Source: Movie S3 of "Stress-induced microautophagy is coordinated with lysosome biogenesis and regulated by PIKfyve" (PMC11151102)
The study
The authors treat cultured MCF10A human breast epithelial cells with drugs that stress lysosomes without rupturing them, such as the sodium-proton ionophore Monensin, and study lysosome membrane turnover and lysosome biogenesis. ATG5 is an autophagy gene needed to attach the protein LC3 to lysosomal membranes.

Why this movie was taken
It follows TFEB, a transcription factor that drives lysosome biogenesis genes, in living cells. All cells express TFEB-GFP (green), which reports where TFEB is in the cell; there is no separate nuclear marker. Four panels: top, Monensin; bottom, Torin1 (an mTOR inhibitor); left, wild-type (wt) cells; right, ATG5 knockout cells (sgATG5). Widefield epifluorescence at 37°C, started immediately after treatment, one frame every 10 min, with a printed clock from 0 to 40 min. No scale bar is visible in the first and last frames.

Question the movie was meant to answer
How is TFEB-GFP distributed between nucleus and cytoplasm over time under each treatment, and does ATG5 make a difference?

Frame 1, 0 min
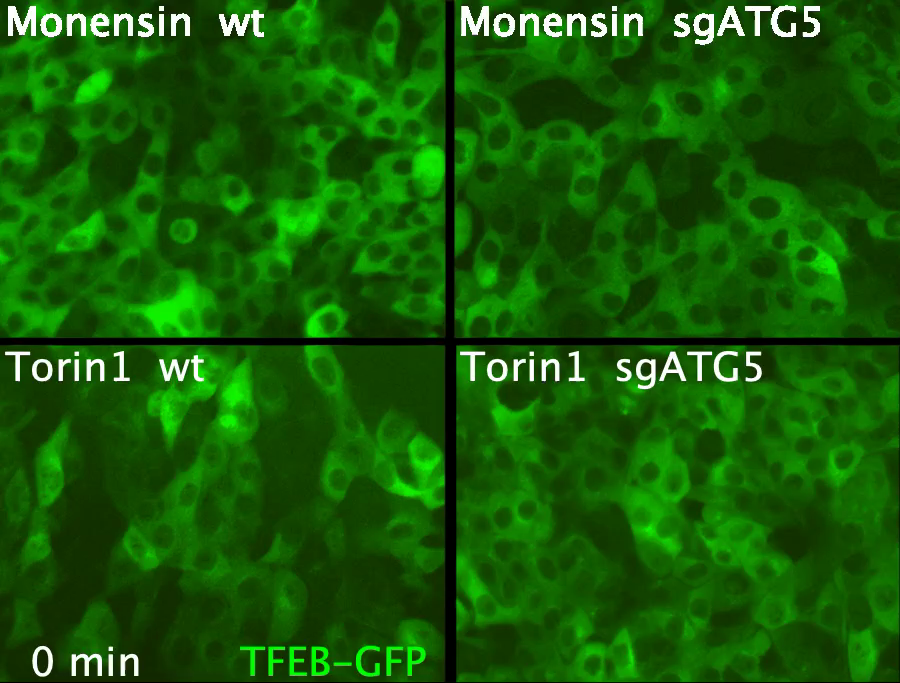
These MCF10A epithelial cells keep TFEB, the transcription factor that switches on lysosome biogenesis genes, mostly in the cytoplasm. In all four panels TFEB-GFP fills the cell bodies and the nuclei stand out as dark ovals, so both genotypes start from a similar resting state. Brightness varies widely between neighbours, probably from uneven expression, so each cell's nucleus is best compared with its own cytoplasm. Nuclear contrast is weaker in some Torin1 wild-type cells; out-of-focus cytoplasmic light or a very early response could explain this.

From other work, Rag GTPases bring TFEB to mTORC1 on the lysosome, where phosphorylation promotes 14-3-3 binding and cytoplasmic retention. Dephosphorylated TFEB accumulates in the nucleus. Torin1 blocks mTOR's kinase activity directly, so it should release TFEB without ATG5. Monensin exchanges protons for sodium, collapsing the lysosomal pH gradient and causing osmotic stress. In other cells, such stress makes the ATG5-containing conjugation machinery attach LC3 and GABARAP proteins to lysosomes; GABARAPs can then sequester FLCN-FNIP, the Rag regulator needed for TFEB phosphorylation.

If that route dominates here, ATG5 loss should blunt the Monensin response but spare Torin1's. TFEB-GFP reports location only, not phosphorylation or LC3 attachment.

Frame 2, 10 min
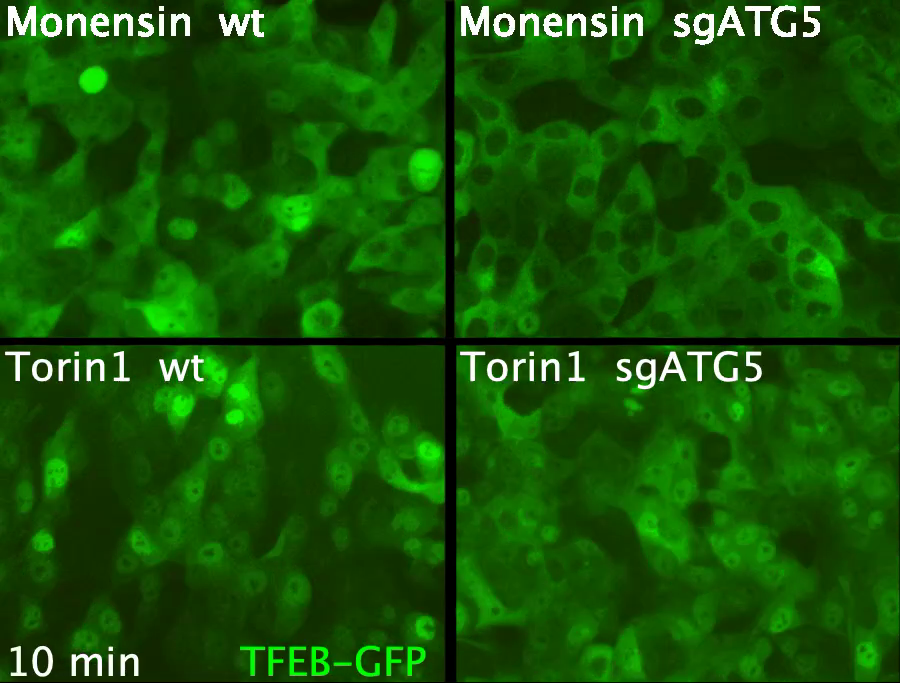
Wild-type cells under Monensin and both genotypes under Torin1 have begun releasing TFEB into the nucleus, while nearly all ATG5-knockout cells under Monensin still hold it in the cytoplasm. In Monensin-treated wild-type cells most dark nuclei have filled toward or to the level of the cytoplasm, and a few stand higher. Small dark spots, probably nucleoli that exclude TFEB, show within several nuclei, so blur alone cannot explain the filling. Torin1 wild-type cells have gone further, with many nuclei now outshining their cytoplasm, though some already had weaker nuclear contrast at 0 min. Torin1 knockout cells are more variable, and only some of their nuclei clearly lead.

Ten minutes favours relocation of existing TFEB over new synthesis. TFEB is known to shuttle continuously, and blocking mTOR slows its export (PMC6098152); losing that phosphorylation probably also frees it from 14-3-3.

The knockout cells' Torin1 response shows that their import machinery works. Their block under Monensin therefore probably lies upstream, consistent with LC3/GABARAP conjugation acting through FLCN-FNIP, though a delay remains possible and ATG5 also serves conventional autophagy.

One bright, spindle-shaped Monensin-treated wild-type cell has rounded into an evenly filled sphere, probably entering mitosis.

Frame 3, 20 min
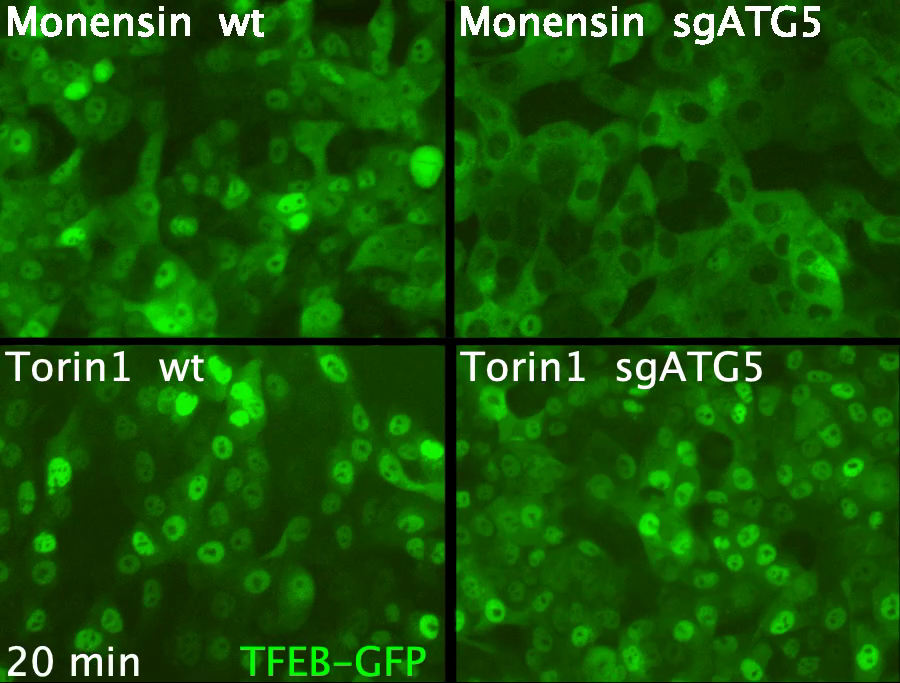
TFEB is now concentrating in the nuclei of Monensin-treated wild-type cells rather than just equalising: many nuclei outshine their own cytoplasm around dark, probably nucleolar, spots, though some cells remain nearly even. Under Torin1, wild-type cells show most nuclei bright and little TFEB left in the cytoplasm. Opposite changes in the two compartments support relocation of existing protein.

Torin1-treated knockout cells have largely caught up, so their more variable response at 10 min was probably a lag rather than a need for ATG5. Measured from their own starting levels, Monensin-treated wild-type cells and Torin1-treated cells of both genotypes have all roughly doubled their nuclear-to-cytoplasmic ratio. Tempo therefore does not separate an indirect lysosomal route from direct kinase block at this sampling.

Most knockout cells under Monensin still exclude TFEB from their nuclei, but roughly a fifth of followed nuclei have filled close to the level of their cytoplasm. Some of these show dark nucleolar spots beside neighbours that stay dark, so a focus shift is unlikely and slow, ATG5-independent release is more probable.

The rounded Monensin-treated wild-type cell has divided into two bright daughters, each with TFEB already concentrated in a compact, probably nuclear body.

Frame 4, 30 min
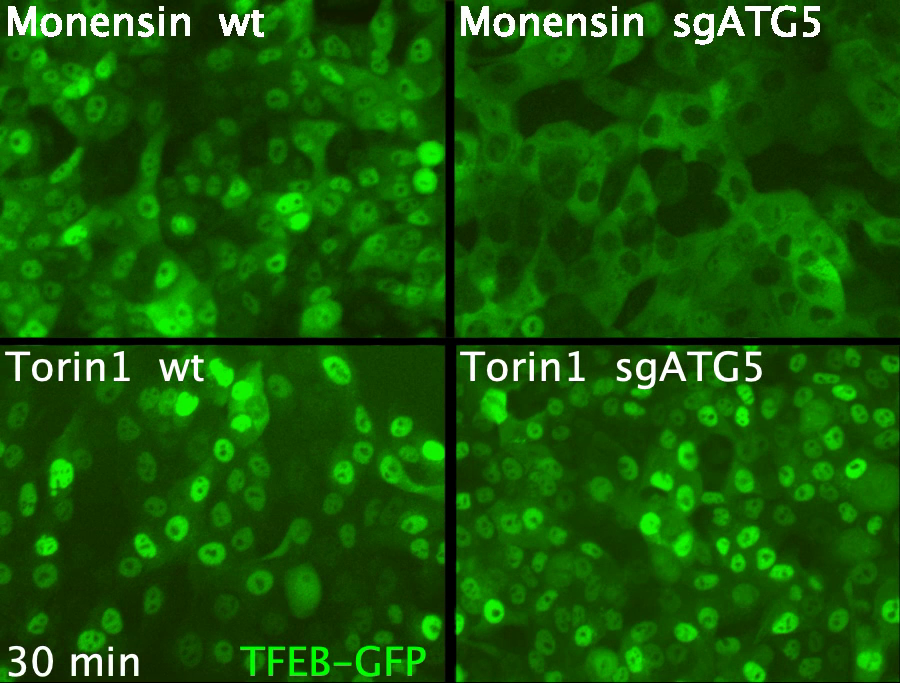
Wild-type cells under Monensin are still importing TFEB, and the slower cells are now catching up. Several that were nearly even at 20 min, including a broad, multinucleate-looking sheet of cytoplasm, now show nuclei brighter than their surroundings, so the earlier variation was probably mostly timing. Torin1-treated wild-type cells keep the same pattern, but their nuclei have brightened by about another fifth over an already dim cytoplasm, so import has not yet levelled off. The knockout cells under Torin1 have also gained nuclear TFEB and now look much like wild type.

The knockout cells under Monensin are shifting slowly. About two thirds of followed nuclei still exclude TFEB, but about a third are now close to their cytoplasm, and several that were dark earlier show sharp nucleolar spots in a filled nucleus. ATG5 loss therefore seems to slow and weaken the response rather than abolish it.

The large, bright, round Monensin-treated wild-type cell divided: a dark bar, probably metaphase chromosomes excluding TFEB, gave way to two round daughters, each still holding a small dark slit. A Torin1-treated wild-type cell lost its distinct nucleus as TFEB spread throughout, probably through mitotic envelope breakdown rather than export.

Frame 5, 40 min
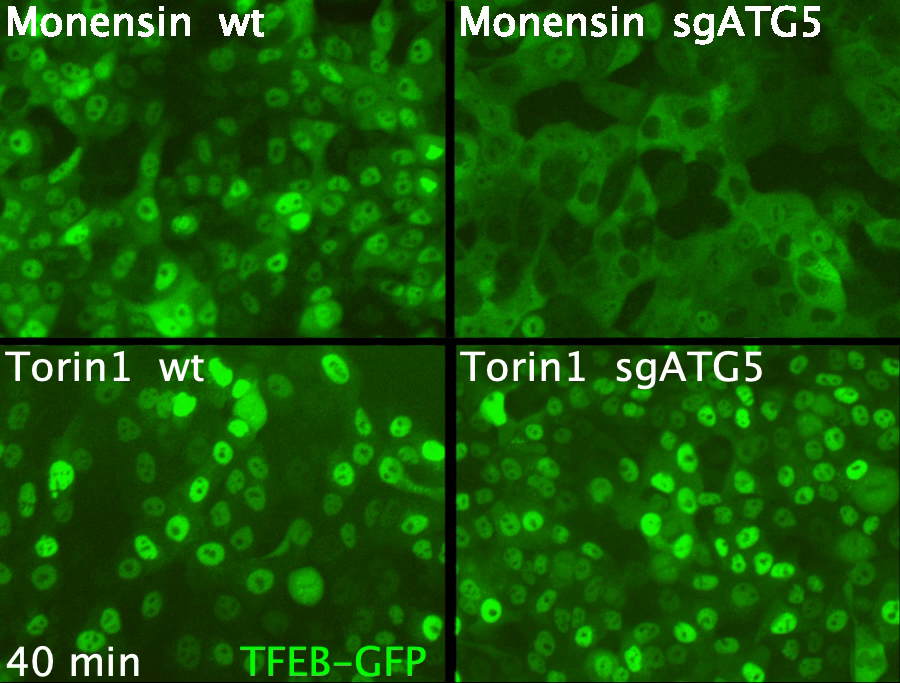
Wild-type cells under Monensin keep moving TFEB from cytoplasm to nucleus: the slower, broad cells now show sharper nuclei against dimmer cytoplasm. Their response is approaching that of Torin1-treated cells, whose gains have slowed in both genotypes.

The two daughters of the large dividing Monensin-treated cell have gone from evenly filled spheres to compact, bright, irregular bodies in much fainter cytoplasm. Their nuclear envelopes have probably re-formed and imported TFEB within 10 min. In the Torin1 wild-type panel, another cell has lost its nuclear outline, probably entering mitosis, while the earlier diffuse cell has rounded up, brightened and gained a dark central bar, probably a metaphase plate. A Torin1 knockout cell shows the same bar, so cells of both genotypes enter mitosis under the drug.

Under Monensin, just over half of the followed ATG5-knockout nuclei still stand darker than their cytoplasm, about four in ten have nearly equalised or filled, and only a few clearly outshine it. Nucleoli are sharp in the filled nuclei while adjacent nuclei stay dark, so this is probably real, partial release. Over 40 min, ATG5 is thus needed for fast, strong concentration under Monensin but not for Torin1's. This fits LC3/GABARAP conjugation acting through FLCN-FNIP plus a weaker ATG5-independent route, but localisation alone cannot prove it.

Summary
Lysosomal mTORC1 signalling normally holds TFEB, the activator of lysosome biogenesis genes, in the cytoplasm. At 0 min TFEB-GFP fills the cytoplasm around dark nuclei in both genotypes. Under Torin1, many wild-type nuclei outshine their cytoplasm by 10 min and most do by 20 min; nuclei keep gaining at 30 min and slow by 40 min. Knockout cells are more variable at 10 min but have largely caught up by 20-30 min. Under Monensin, wild-type nuclei fill toward the level of the cytoplasm at 10 min, many exceed it at 20 min, and slower cells follow by 30-40 min. Knockout nuclei fill slowly and unevenly: about a fifth are near cytoplasmic level at 20 min and about four in ten at 40 min, but few clearly exceed it. Nuclear gain with cytoplasmic loss indicates relocation of existing protein.

Other work indicates that Torin1 blocks TFEB phosphorylation directly (PMC6098152), whereas Monensin raises lysosomal pH and triggers V-ATPase-dependent LC3/GABARAP conjugation; GABARAP then sequesters FLCN-FNIP, which controls RagC/D and so TFEB phosphorylation (PMC11361636). In another movie of this study, the V-ATPase inhibitor ConA kept TFEB mostly cytoplasmic under Monensin, as this route predicts. The present movie fits the route but does not show its steps.

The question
Monensin sends TFEB into wild-type nuclei progressively, filling them at 10 min and concentrating it from 20 to 40 min, whereas ATG5-knockout cells respond slowly and weakly, with just over half of followed nuclei still darker than their cytoplasm at 40 min. Torin1 concentrates TFEB in nuclei of both genotypes, clearly so by 20 min. ATG5 is therefore needed for a fast, strong Monensin response over 40 min but dispensable for Torin1's. The movie answers this clearly for these fields: 0 min shows the common start, 10 min the early divergence, and 20-40 min its persistence. The knockout block is partial, since filled nuclei show sharp nucleoli beside nuclei that stay dark; the movie does not settle whether residual ATG5 or another route lets TFEB through. It shows one field per condition, without an untreated or ATG5-rescue control, and cannot establish mechanism.

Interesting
1. Monensin-treated knockout nuclei fill one by one from 10-20 min onward. Residual ATG5 in some cells or a slower ATG5-independent route could cause this; in HeLa cells with damaged lysosomes, a conjugation-independent phase of TFEB regulation has been described (PMC12396377). Confidence that the filling is real is moderate to high; its cause is unknown. Confocal imaging with a nuclear marker for several hours, ATG5 staining, clonal knockouts and an untreated control would test it.

2. Relative to their own starting ratios, Monensin-treated wild-type cells and Torin1-treated cells of both genotypes concentrate TFEB at similar rates, although one drug should act indirectly. LC3/GABARAP conjugation may be as quick as kinase block, or TFEB shuttling may limit both. The Monensin field in the other movie lags by up to 10 min, so field or drug delivery matters. Confidence is moderate. One-minute imaging of mixed, genotype-marked cells in one dish, with ATG5 re-expression, would separate these.

3. Two Monensin-treated wild-type cells divided, and their daughters soon held compact, probably nuclear TFEB. In the other movie, daughters under Apilimod alone did the same while most neighbours kept TFEB out, so rapid loading after division probably does not need Monensin. Division is fairly certain; re-import is probable. Imaging DNA and a nuclear-envelope marker at one-minute intervals, with untreated divisions and a TFEB nuclear-import mutant as controls, would show whether new nuclei trap TFEB regardless of stress.

